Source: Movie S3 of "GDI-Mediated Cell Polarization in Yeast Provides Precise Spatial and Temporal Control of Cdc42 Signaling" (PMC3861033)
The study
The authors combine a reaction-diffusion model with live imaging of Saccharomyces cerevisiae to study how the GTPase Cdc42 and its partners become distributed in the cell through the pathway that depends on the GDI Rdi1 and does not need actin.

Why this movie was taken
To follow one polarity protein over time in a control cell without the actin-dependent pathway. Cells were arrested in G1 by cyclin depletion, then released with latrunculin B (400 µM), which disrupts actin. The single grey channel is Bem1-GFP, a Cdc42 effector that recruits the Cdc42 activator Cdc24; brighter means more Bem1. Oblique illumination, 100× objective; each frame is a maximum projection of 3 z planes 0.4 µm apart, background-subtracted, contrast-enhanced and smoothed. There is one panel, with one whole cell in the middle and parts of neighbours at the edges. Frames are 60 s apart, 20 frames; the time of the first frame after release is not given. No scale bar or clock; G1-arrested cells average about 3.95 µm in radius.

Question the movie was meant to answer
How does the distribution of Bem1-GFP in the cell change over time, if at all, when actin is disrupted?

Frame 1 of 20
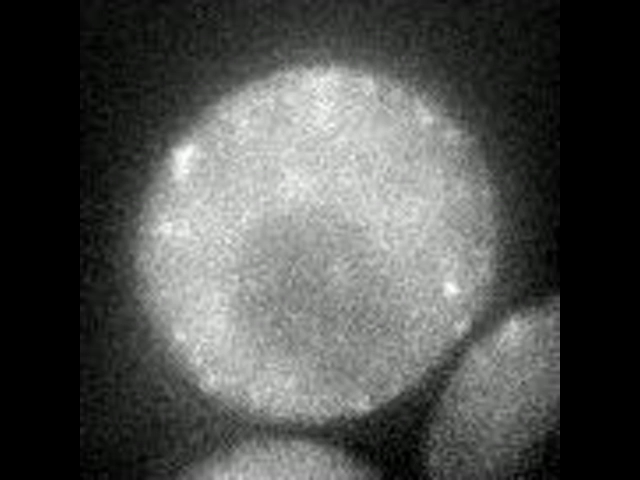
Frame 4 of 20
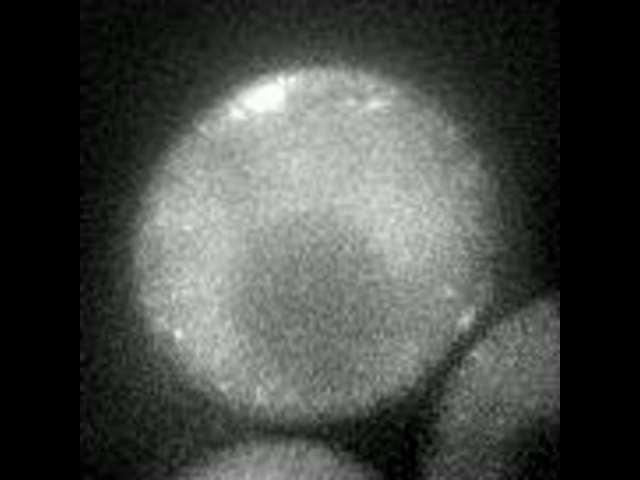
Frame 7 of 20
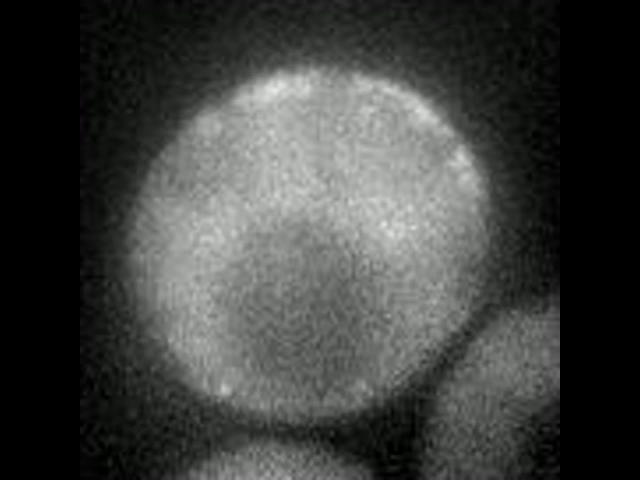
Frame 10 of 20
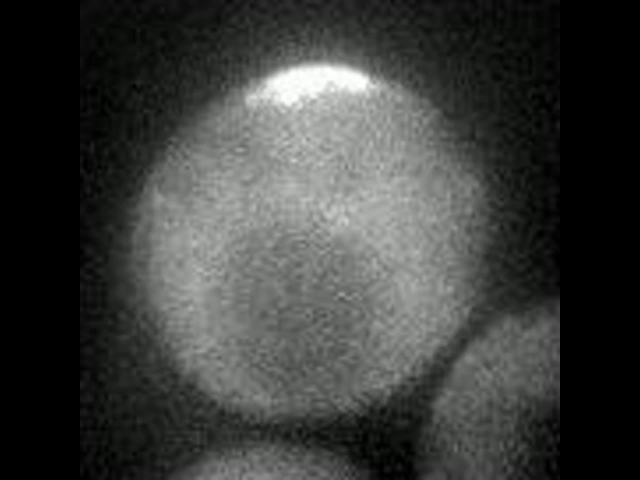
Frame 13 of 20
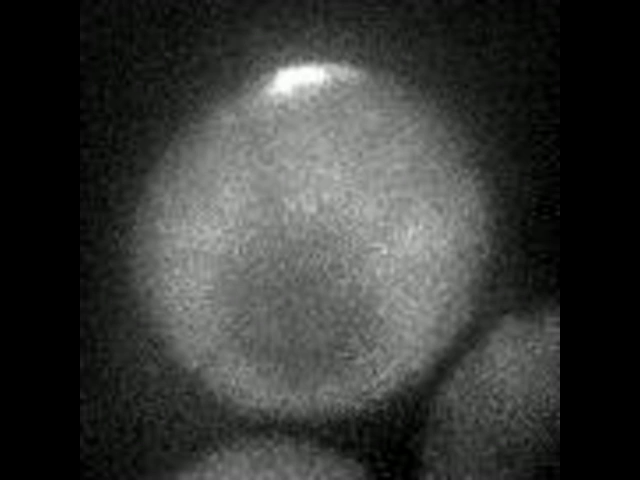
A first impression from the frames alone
Before the lasting cap, Bem1 alternates between a compact focus and a spread arc, roughly every two minutes. Seen: compact cluster (frames 1-2), patchy arc (3), compact bright patch (4), dim arc (5), compact patch at nearly the same place (6), spread domains (7-8), then a strong cap (9). The dim phases are wider, so Bem1 appears to spread as well as detach. Known: positive feedback with delayed negative feedback can make yeast polarity clusters oscillate. Inference: an excitable focus may send active Cdc42 outward, become briefly refractory and condense again. At one frame per minute, a two-minute rhythm is at the sampling limit and may be aliased or chance.

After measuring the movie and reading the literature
Polarity patches flicker irregularly before the lasting cap
In the one yeast cell filmed with the polarity protein Bem1, small patches come, go and change place for about eight minutes before one lasting cap forms; a regular two-minute rhythm is not shown.

What speaks against the reader's idea comes first: a two-minute rhythm is not above chance in this one cell, and the tests it needs (faster full-depth imaging, many cells, Cdc24 mutants) cannot be run on these movies.

Before a yeast cell commits to a bud site, Bem1 gathers on the membrane with active Cdc42. In 1 of 1 Bem1 cell, patches brighten, fade and change place before the lasting cap at frame 9. It is not one focus opening and closing. The cluster of frames 1-2 sits at 148 degrees and the next patch near 110 degrees, some 2.7 um away; frame 3 shows both. At the second site, peak height over frames 3-8 goes up and down (0.51, 0.65, 0.47, 0.61, 0.56, 0.71), but six random values zigzag like this 17% of the time, and over nine frames the number of turns in width is ordinary (P = 0.57).

Focus may contribute: brightness changes follow edge sharpness elsewhere on the cell (r = 0.62, p = 0.008). Against that, blurring frame 4 to match frame 5 changes neither peak nor width. Widths vary more early than late, and 3 of 6 lie clearly outside simulated noise.

Spreading from the focus is unproven rather than excluded. Centre and flanks change in opposite directions in 3 of 5 transitions, as spreading and condensing would give. But from frame 4 to 5 the centre dims with no gain in the flanks, and from 6 to 7 a separate domain appears on the right while total signal nearly doubles.

The best-supported account is irregular assembly, loss and relocation of patches until one persists (about 0.7). Why patches vanish is untested. Movie S2, with Cdc42, shows one steady site: 0 of 1 comparable movie repeats it.

The paper uses this same cell in Figure 3F-G but starts at frame 8, where the cap is broadest. Its text says clusters first emerge as single faint broad caps, with multiple clusters in 3.8% of 209 Cdc42 cells. In the four frames before that start, the patch was 1.4-2.8 um wide. That order is the most interesting point, but it is one cell in a thin slab.

Serial assembly, disassembly and relocation in latrunculin is already stated in PMC4728132, which also cites oscillations from negative feedback on Cdc24 and discusses why this source paper saw few multi-cluster states. The finding is known in kind; the rhythm and the excitable-focus mechanism are not supported.

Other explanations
1. Two-minute excitable cycle (a focus sends out active Cdc42, becomes refractory, condenses again): about 0.1. For: peak zigzags in frames 3-8; opposite core and flank changes in 3 of 5 transitions. Against: zigzag P = 0.17; whole window P = 0.57; frames 1-2 are another site; no significant width-peak link (Spearman +0.09 in frames 3-8; change against change -0.34, p = 0.41); new distant domain and doubled signal at 6-7. Spreading is unproven, not excluded. The needed tests, faster imaging, many cells and Cdc24 mutants, cannot be run.
2. Focus, z-slab or illumination change as the whole cause: about 0.15. For: sharpness-peak correlation r = 0.62; mature-cap height scatter is as large in absolute terms. Against: matching blur leaves frame 4's peak and width unchanged; new domains appear at new angles. A change in which cortex lies in the 3-plane slab cannot be excluded.
3. Cell rotation as the main cause: about 0.03. The vacuole centroid moves left (335-341 to 300 px over frames 1-9), but frame 3 holds both sites at once.
4. Display scaling, bleaching or repeated frames: about 0.02. Cytosol falls smoothly 196 to 159 over frames 1-9, no repeated frames, ratios used. Saturation clips the brightest patches.

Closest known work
PMC4728132 (opened by passages): nearest. Same: states that in latrunculin polarity clusters serially assemble and disassemble, sometimes relocating (citing Howell 2012, Okada 2013, Wedlich-Soldner 2004, Wu 2013); describes oscillating clusters traced to Cdc24 phosphorylation (Howell 2012, Kuo 2014); discusses why Klunder 2013 (this source) saw fewer multi-cluster states (medial planes, large cells). Left as new: only that this same cell's unplotted frames show such behaviour, with compact patches before the broad cap. Howell 2012 and Kuo 2014 were not found in the open set and not read.
PMC3730058 (opened): latrunculin-treated cells with moving Cdc42 clusters chased by septins after about 12 min; mentions in-place oscillations and travelling waves. Differs: slower and septin-linked.
PMC10569529 (opened): erratic assembly and relocation, in mating cells.
PMC7328677 (opened): wandering Cdc42-GTP in early G1 with putative delayed negative feedback.
PMC5536948 (opened): Latrunculin A lowers polarization efficiency; cites oscillations and waves.

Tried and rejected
- Two-minute period: turning-point permutation test, not above chance; could not be tested at finer time.
- Width and intensity trading off: no significant correlation, though core and flank oppose in 3 of 5 transitions, so left open.
- Spreading as the whole story: rejected for 4-5 (flanks flat) and 6-7 (total doubles), not for the local part of 6-7.
- Pure blur: does not widen frame 4 or lower its peak at the matching sharpness.
- Pure noise in width: rejected for frames 3, 6 and 8 only.
- Repeat in Movie S2: none.
- First focus test failed with a script error, rerun in checks.
- Searches did not return Howell 2012, Kuo 2014 or Wu 2013.

